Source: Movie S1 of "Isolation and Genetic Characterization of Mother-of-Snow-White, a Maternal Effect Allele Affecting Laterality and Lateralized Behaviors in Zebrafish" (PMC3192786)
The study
The authors work with zebrafish from a line selected by a behavioural test of eye use. They group embryos by their mother's genotype at a locus called msw, and examine left-right development, including Kupffer's vesicle (KV), a transient, fluid-filled ciliated structure at the tail end of the notochord.

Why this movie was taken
To look at fluid movement in the KV of a live embryo at the 10-somite stage. Fluorescent beads, 0.5 µm across, were injected into the KV as passive tracers; bright spots are beads, and no cell or tissue is labelled. Single greyscale panel, dorsal view, KV facing up, 40x water-immersion lens on a fluorescence microscope. The caption gives the mother's genotype as msw+/+, but the text describes injecting only embryos from wild-type or msw-/- mothers, so the genotype is unsure. A companion movie shows a wild-type embryo. No frame interval, clock, scale bar or embryo axes are given, and the KV is not outlined in the frames.

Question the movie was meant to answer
Do the beads inside the KV move, and if so, is there any consistent pattern or direction?

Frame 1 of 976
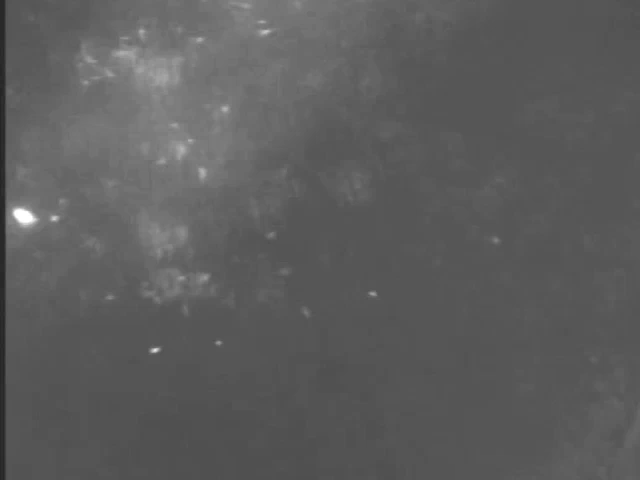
Kupffer's vesicle is a small fluid-filled sac whose epithelial cells typically each project one motile cilium into the lumen. Work in other zebrafish shows that these cilia rotate with a tilt and are densest on the anterior-dorsal side, so together they drive a net circulation, counterclockwise in dorsal view (PMC4980428). This flow lowers the Nodal antagonist *dand5* on the left, leaving it right-biased by about the 8-somite stage (PMC10361723), so Nodal (*southpaw*) signalling is favoured on the left and later guides heart and gut placement. Fluid-removal experiments put the most sensitive window at 4-6 somites (PMC10361723), so flow at 10 somites probably comes near the end of its instructive period. At this scale viscosity dominates, so directed flow should persist only while cilia drive it. The injected beads therefore test ciliary output: beads carried by flow should share curved paths, while beads in still fluid should only jitter by Brownian motion. Beads stuck to the lining or lodged in tissue would stay put whatever the cilia do.

At this moment the embryo holds scattered small, sharp beads, a much brighter body that is probably a bead clump, and hazy patches that are probably beads or scattered light out of focus. The cilia and vesicle wall are unlabelled, so the frame cannot show which beads lie in the lumen. A few spots are elongated, but one frame cannot separate motion from bead doublets or blur, so whether the fluid is flowing remains open.

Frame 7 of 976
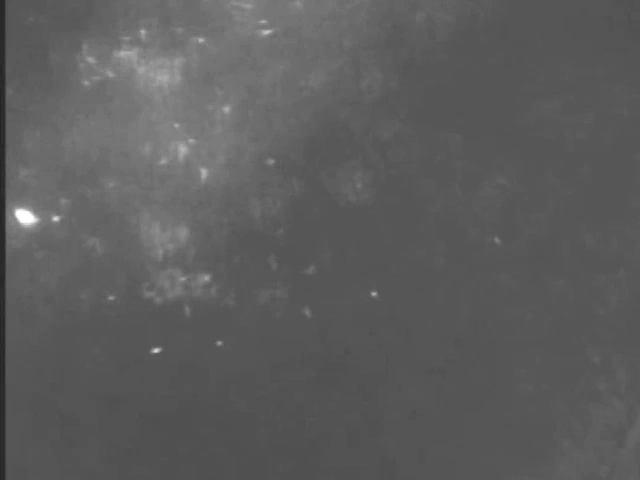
The vesicle fluid appears to be moving, carrying a few beads while most others stay put. One faint bead near the middle of the scattered beads shifts steadily toward the right of the view. Another, on the far side of the same small region, sharpens and moves up and to the left. Whole-embryo drift cannot explain opposite paths, because the bright clump and surrounding beads shift together only slightly. Successive steps in a consistent direction also favour flow over Brownian jitter, though the tracks are short.

Together the paths fit a counterclockwise turn, as expected if tilted, rotating cilia are driving circulation. Two beads cannot establish a whole vortex, however, and without embryo axes its left-right meaning is unclear. A third bead moves slightly and dims, probably leaving the focal plane. The region between the moving beads is probably lumen, while the stationary beads are probably stuck to the lining or lodged in tissue.

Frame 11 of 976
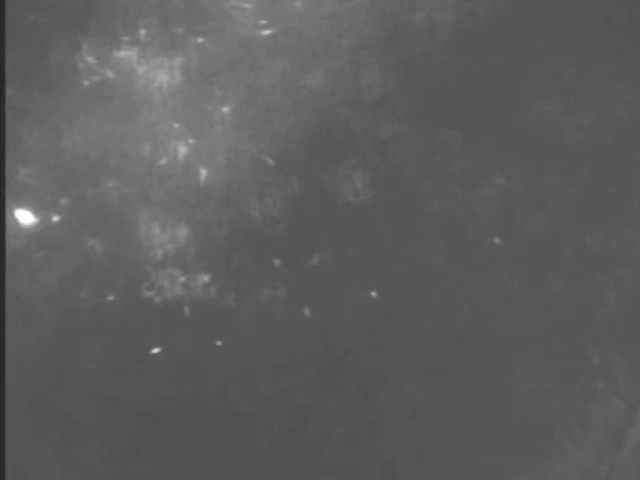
The vesicle fluid is still carrying the same few beads, and their paths still fit one turning current. The right-hand of two faint beads near the middle keeps climbing toward the top of the view and slightly right. Its left-hand neighbour edges rightward and changes from a streak to a compact spot. Both paths could belong to the lower and right-hand sides of a counterclockwise circuit, as expected from tilted cilia.

The bead on the far, upper side steps up and left again, then in the last frame is drawn out over the two positions it has just left. This single-frame setback is not shared by the other moving beads, so it is weak evidence for a real reversal. It could be a second bead on the same path, blending of successive frames, or a brief Brownian or local excursion.

A faint spot between them fades, probably out of focus. The clump and most other beads stay put, so whole-embryo movement explains little. A consistent circulation remains plausible but unproven.

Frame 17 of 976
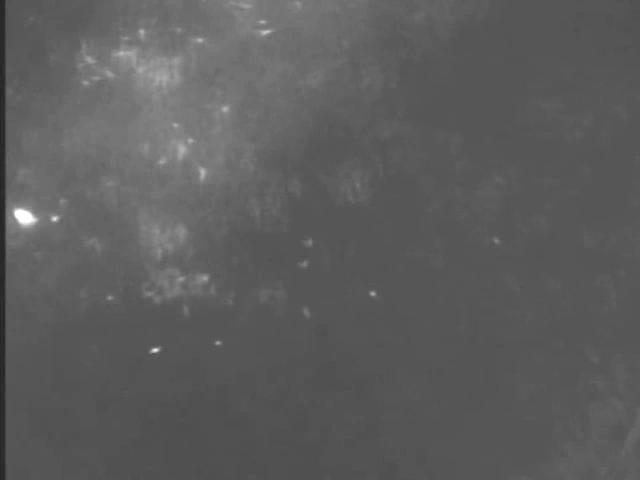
The vesicle fluid now looks more clearly as if it is turning, because one bead's path bends. The right-hand of the two central beads climbs toward the top of the view, then veers left as it goes, while its neighbour keeps travelling rightward until it lies almost directly beneath. On the far, upper side, the third bead steps left again, beyond its earlier positions, then spreads into a faint blur, probably as it leaves focus.

Rightward below, upward on the right and leftward above is the order expected of a counterclockwise circuit, probably driven by tilted, rotating cilia. Brownian jitter would not readily give such ordered paths.

The nearby bead just below these two barely moves, so it is probably stuck to the lining or lodged in tissue. No bead has yet completed a loop, and the descending left side remains unsampled.

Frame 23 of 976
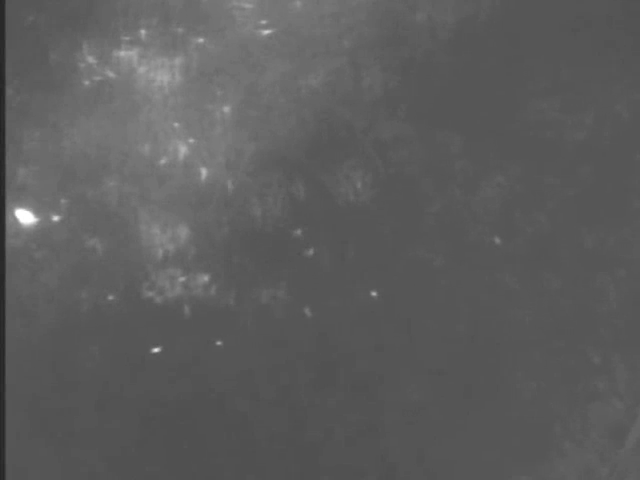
The vesicle fluid is now turning along a shared path, as expected if many cilia together drive one circulation. The leading central bead has rounded the bend and travels up and left, while its follower stops moving rightward and climbs toward where the leader just was. Two tracers taking the same curve in turn are hard to explain by independent Brownian jitter.

The descending left side, unsampled until now, also has a tracer. The blurred spot on the upper left moves left and then downward, sharpening as it probably comes back into focus. It is very probably the upper bead that had blurred, since the faint blur links the two without a jump in position. That one bead has then crossed the upper side leftward and turned down on the left.

Together, the tracers now cover rightward, upward, leftward and downward flow, strengthening the case for a counterclockwise vortex in this view. The surrounding beads and clump barely shift, so embryo drift cannot produce these paths. No single bead has yet completed a loop, and the descending track is short and faint.

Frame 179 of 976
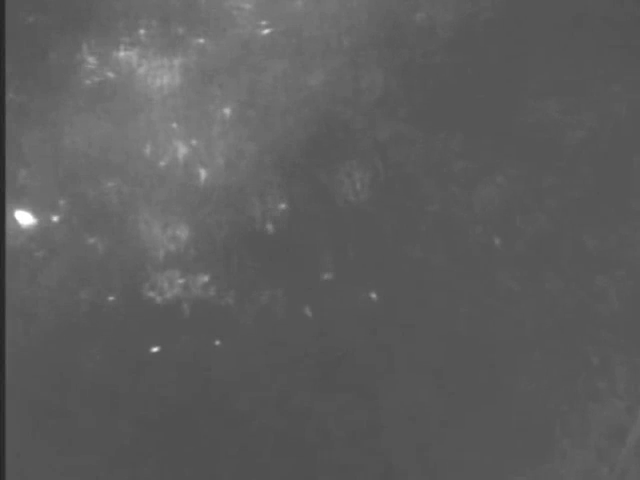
The vesicle fluid is still circulating counterclockwise more than 150 frames later, so this is sustained flow rather than a brief swirl left by the injection. At this scale, viscosity would stop coasting fluid almost at once, so something must keep driving it, most likely the rotating, tilted cilia, which remain unseen.

In the run-up to this frame, a lower bead travels rightward and starts to climb, while a bead on the right side rises and drifts left. A third creeps left along the inner side and vanishes. A spot that is probably the same bead reappears farther left and then edges downward. That strengthens the descending-side evidence, although the gap breaks its identity.

The bead just below this circuit stays put, as do the clump and the beads around it. They are probably fixed to the lining or outside the lumen, so embryo drift is ruled out again. No single tracer has been followed through a whole loop, and the view's left-right orientation remains unknown.

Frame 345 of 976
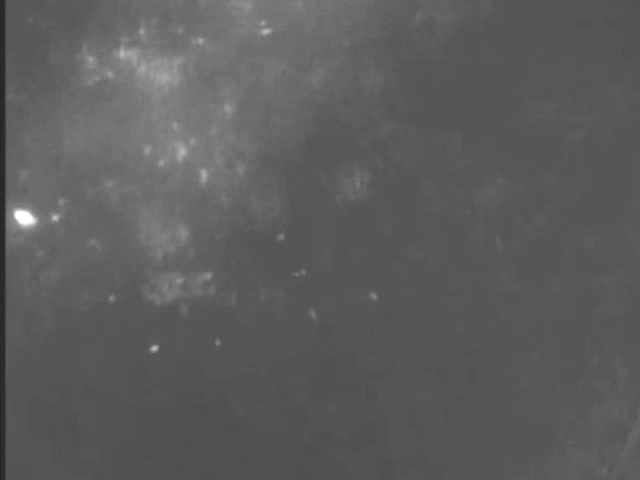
The vesicle fluid still circulates counterclockwise, about 165 frames after the last view, so the drive has persisted with no sign of reversal. The descending side, previously supported only by short or broken tracks, now has a much better tracer: one bead moves steadily down the left of the circuit, bends rightward, and can be followed through most of its descent and into the lower turn. On the right, a second bead climbs, then veers left and slows, while beads on the far, upper side drift leftward and fade, probably leaving the focal plane.

These coordinated paths fit continuous pumping by tilted, rotating cilia, still inferred rather than seen. Bead progress is uneven, including a brief backward step at the lower turn, perhaps from local swirls near cilia, Brownian jitter or depth changes.

The surrounding beads and clump stay fixed, again excluding embryo drift. One bead now gives almost a whole circuit: in about 80 frames it descends the left side, rounds the lower turn, climbs the right as a blur, and crosses the upper side back nearly to its start. It is faintest on the climb, so its identity there is very probable rather than certain.

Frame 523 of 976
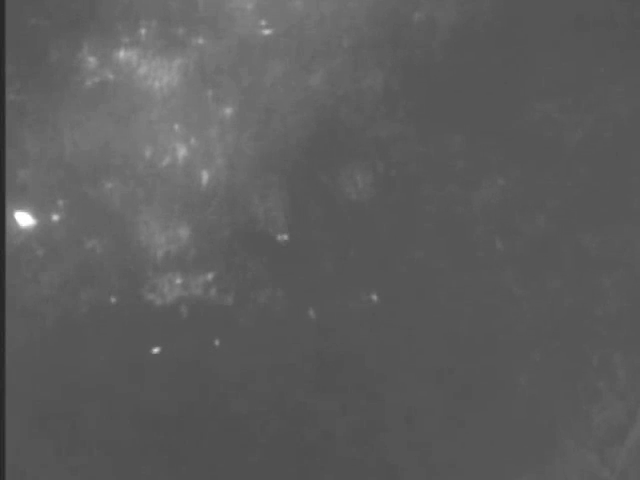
The vesicle fluid keeps its counterclockwise circulation with no visible reversal, so the drive, most likely the unseen tilted, rotating cilia, has lasted through more than half the movie. The clearest tracer in the latest stretch travels rightward along the lower side, climbs on the right and then curves left, covering about half a circuit. Meanwhile another bead descends on the left, drifting rightward, then fades, probably out of focus.

The first bead ends beside another spot on the upper, inner side. A separate bead had already drifted in from the right and lingered there, so the pair is more likely two tracers than one moving bead doubled by frame blending, though their identities merge. The first bead's speed is uneven. Other beads do not clearly speed up and slow down with it, so frame timing is a poor explanation; depth changes, local flow or Brownian jitter are more likely.

The clump and outlying beads hold their places, again confining flow to a small region. Because this is a dorsal view, the sense of rotation matches the wild-type pattern known from other work even without embryo axes, provided the image is not mirrored.

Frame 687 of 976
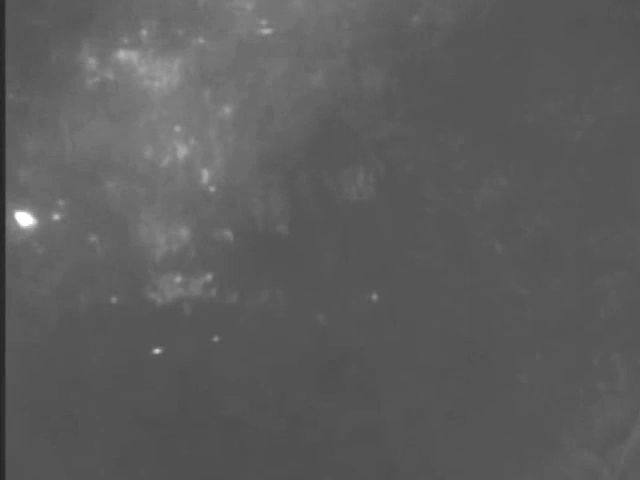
The vesicle fluid is still turning counterclockwise roughly 160 frames later, and its flow pattern looks essentially unchanged. At least four beads now sample the circuit. One crosses the upper side leftward, turns down on the left and catches up with another already ahead of it there; the two descend close together and begin to bend right. A third sharpens from a blur behind them and starts down the same side. A fourth climbs on the right and veers left, ending almost where the climbing bead in the earlier view did.

Repeated use of the same routes points to a stable circulation, as would arise if many tilted, rotating cilia beat continuously. The upper bead takes a wider path than the climbing one, so the beads probably ride different radii of one vortex.

The clump and most outlying beads hold still. The bead just below the circuit has dimmed almost into the background and shifted slightly against its neighbours, so it may be loosely held rather than firmly fixed. No bead is followed through a complete loop in this stretch.

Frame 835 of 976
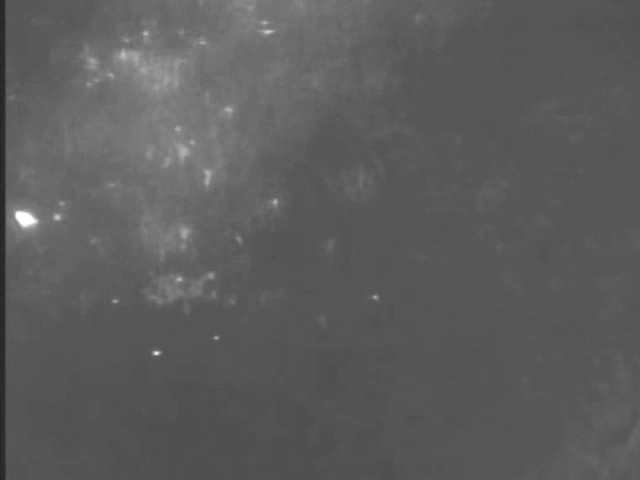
The vesicle fluid is still turning counterclockwise about 150 frames later, with no clear sign of the circulation stopping or reversing, so its drive persists. One bead comes down the left, rounds the lower turn rightward and blurs, and what is probably the same bead then climbs on the right, still out of focus. A second descends behind it on a wider path and fades. A third then appears on the left and starts down close to the second bead's route, which again suggests a stable flow sustained by many beating cilia, still unseen.

One bright bead on the upper, inner side barely advances while the others pass. It had come in from the right with the current, slowed before frame 800 and hovered for about 30 frames, and it is now edging upward. That history argues against a permanently stuck bead and favours slow fluid near the vortex centre, though a brief catch on the lining or a change of depth remains possible. Speed evidently varies within the vesicle.

The clump and most outlying beads stay fixed, ruling out embryo drift. No unbroken full loop is seen in this stretch.

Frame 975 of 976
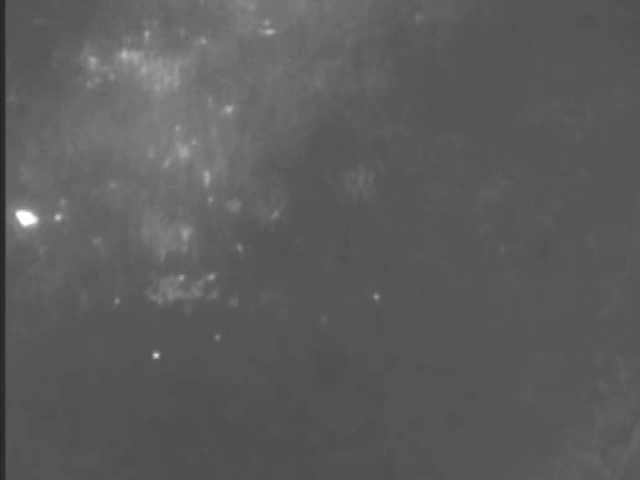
The vesicle fluid is still circulating counterclockwise as the movie ends, so its drive, most likely the unseen tilted, rotating cilia, has lasted throughout without visible reversal. One bead crosses the upper side leftward, slows, then turns downward and blurs. Farther out on the left, one bead descends and fades, and another follows almost the same route. A spot below them, probably the first bead back in focus, continues down and bends rightward. On the right, a bead climbs while drifting left, then fades.

A spot on the inner side of the circuit hardly moves while beads pass. It seems to have drifted in with the current by about frame 941, and it settles close to where the slow bead hovered before frame 835. A slow zone near the vortex centre therefore fits better than a permanently stuck bead, though depth is unresolved. The clump and outlying beads stay nearly fixed.

Ordered, repeated paths argue for directed flow over Brownian jitter, and one earlier bead could be followed almost all the way round. This embryo's circulation thus looks grossly normal, but the movie cannot show cilia number, local flow strength or later left-right gene expression, and the uncertain genotype limits any link to msw.

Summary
Kupffer's vesicle (KV) is a fluid-filled epithelial sac. In other zebrafish work, its tilted, rotating motile cilia drive a counterclockwise flow in dorsal view (PMC4980428), which lowers the Nodal antagonist *dand5* on the left (PMC10361723) and so favours left-sided Nodal signalling. The cilia are unlabelled here, so the beads report only their probable output. Time is known only by frame number.

By frames 7-17 a few beads moved against a nearly fixed background, and one path curved upward, then left. By frame 23 a second bead took the same bend, and another crossed the upper side and turned down on the left. Counterclockwise motion dominated in every stretch of the movie, with no visible reversal of the circulation; from frame 23 on, 83-91% of tracked bead steps ran that way. Because viscosity would stop undriven fluid almost at once, this persistence implies continuous driving, most likely by cilia. Most beads outside the circuit moved only slowly and slightly, and are probably stuck to the lining or outside the lumen.

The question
Yes, some beads move, and their consistent direction is counterclockwise in this view. The movie answers the question clearly for direction, but only partly for the whole flow pattern. The best evidence is the shared bend at frames 17-23, a bead that goes almost all the way round between about frames 265 and 349, the half circuit before frame 523, and repeated routes before frames 687 and 975. Near-stationary beads rule out embryo drift, and ordered paths argue against Brownian motion. The near-complete loop includes faint, blurred stretches, so its identity is very probable, not certain. Beads in the companion wild-type movie also turn mostly counterclockwise. Speed cannot be calibrated, and left-right meaning assumes an unmirrored dorsal view. With one embryo of uncertain genotype, the movie cannot show what msw does.

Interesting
First, beads repeatedly fade and then sharpen farther along the circuit. The flow may carry them through depth, on tilted or helical paths. I am moderately sure they change depth, but unsure of the path shape; fast volumetric tracking would test it.

Second, two beads hover at nearly the same inner place while others pass, before frames 835 and 975. Both seem to arrive with the current, and the first later drifts away, so they were probably not permanently stuck. They lie beside a small patch that tracers never clearly enter, so slow fluid near the vortex centre is likely, but brief contact with the lining or another depth is possible. Labelling the apical membrane and cilia while mapping bead speeds would separate these.

Third, outlying beads shift slowly relative to one another. Between frames 1 and 975, two neighbours below the circuit move slightly in opposite vertical directions, and the bead just below the circuit shifts rightward and fades almost to background. The tissue may be deforming as the embryo grows, or beads may be loosely held. The shift is fairly clear, its cause is not; membrane-labelled time-lapse with fixed landmarks would test it.

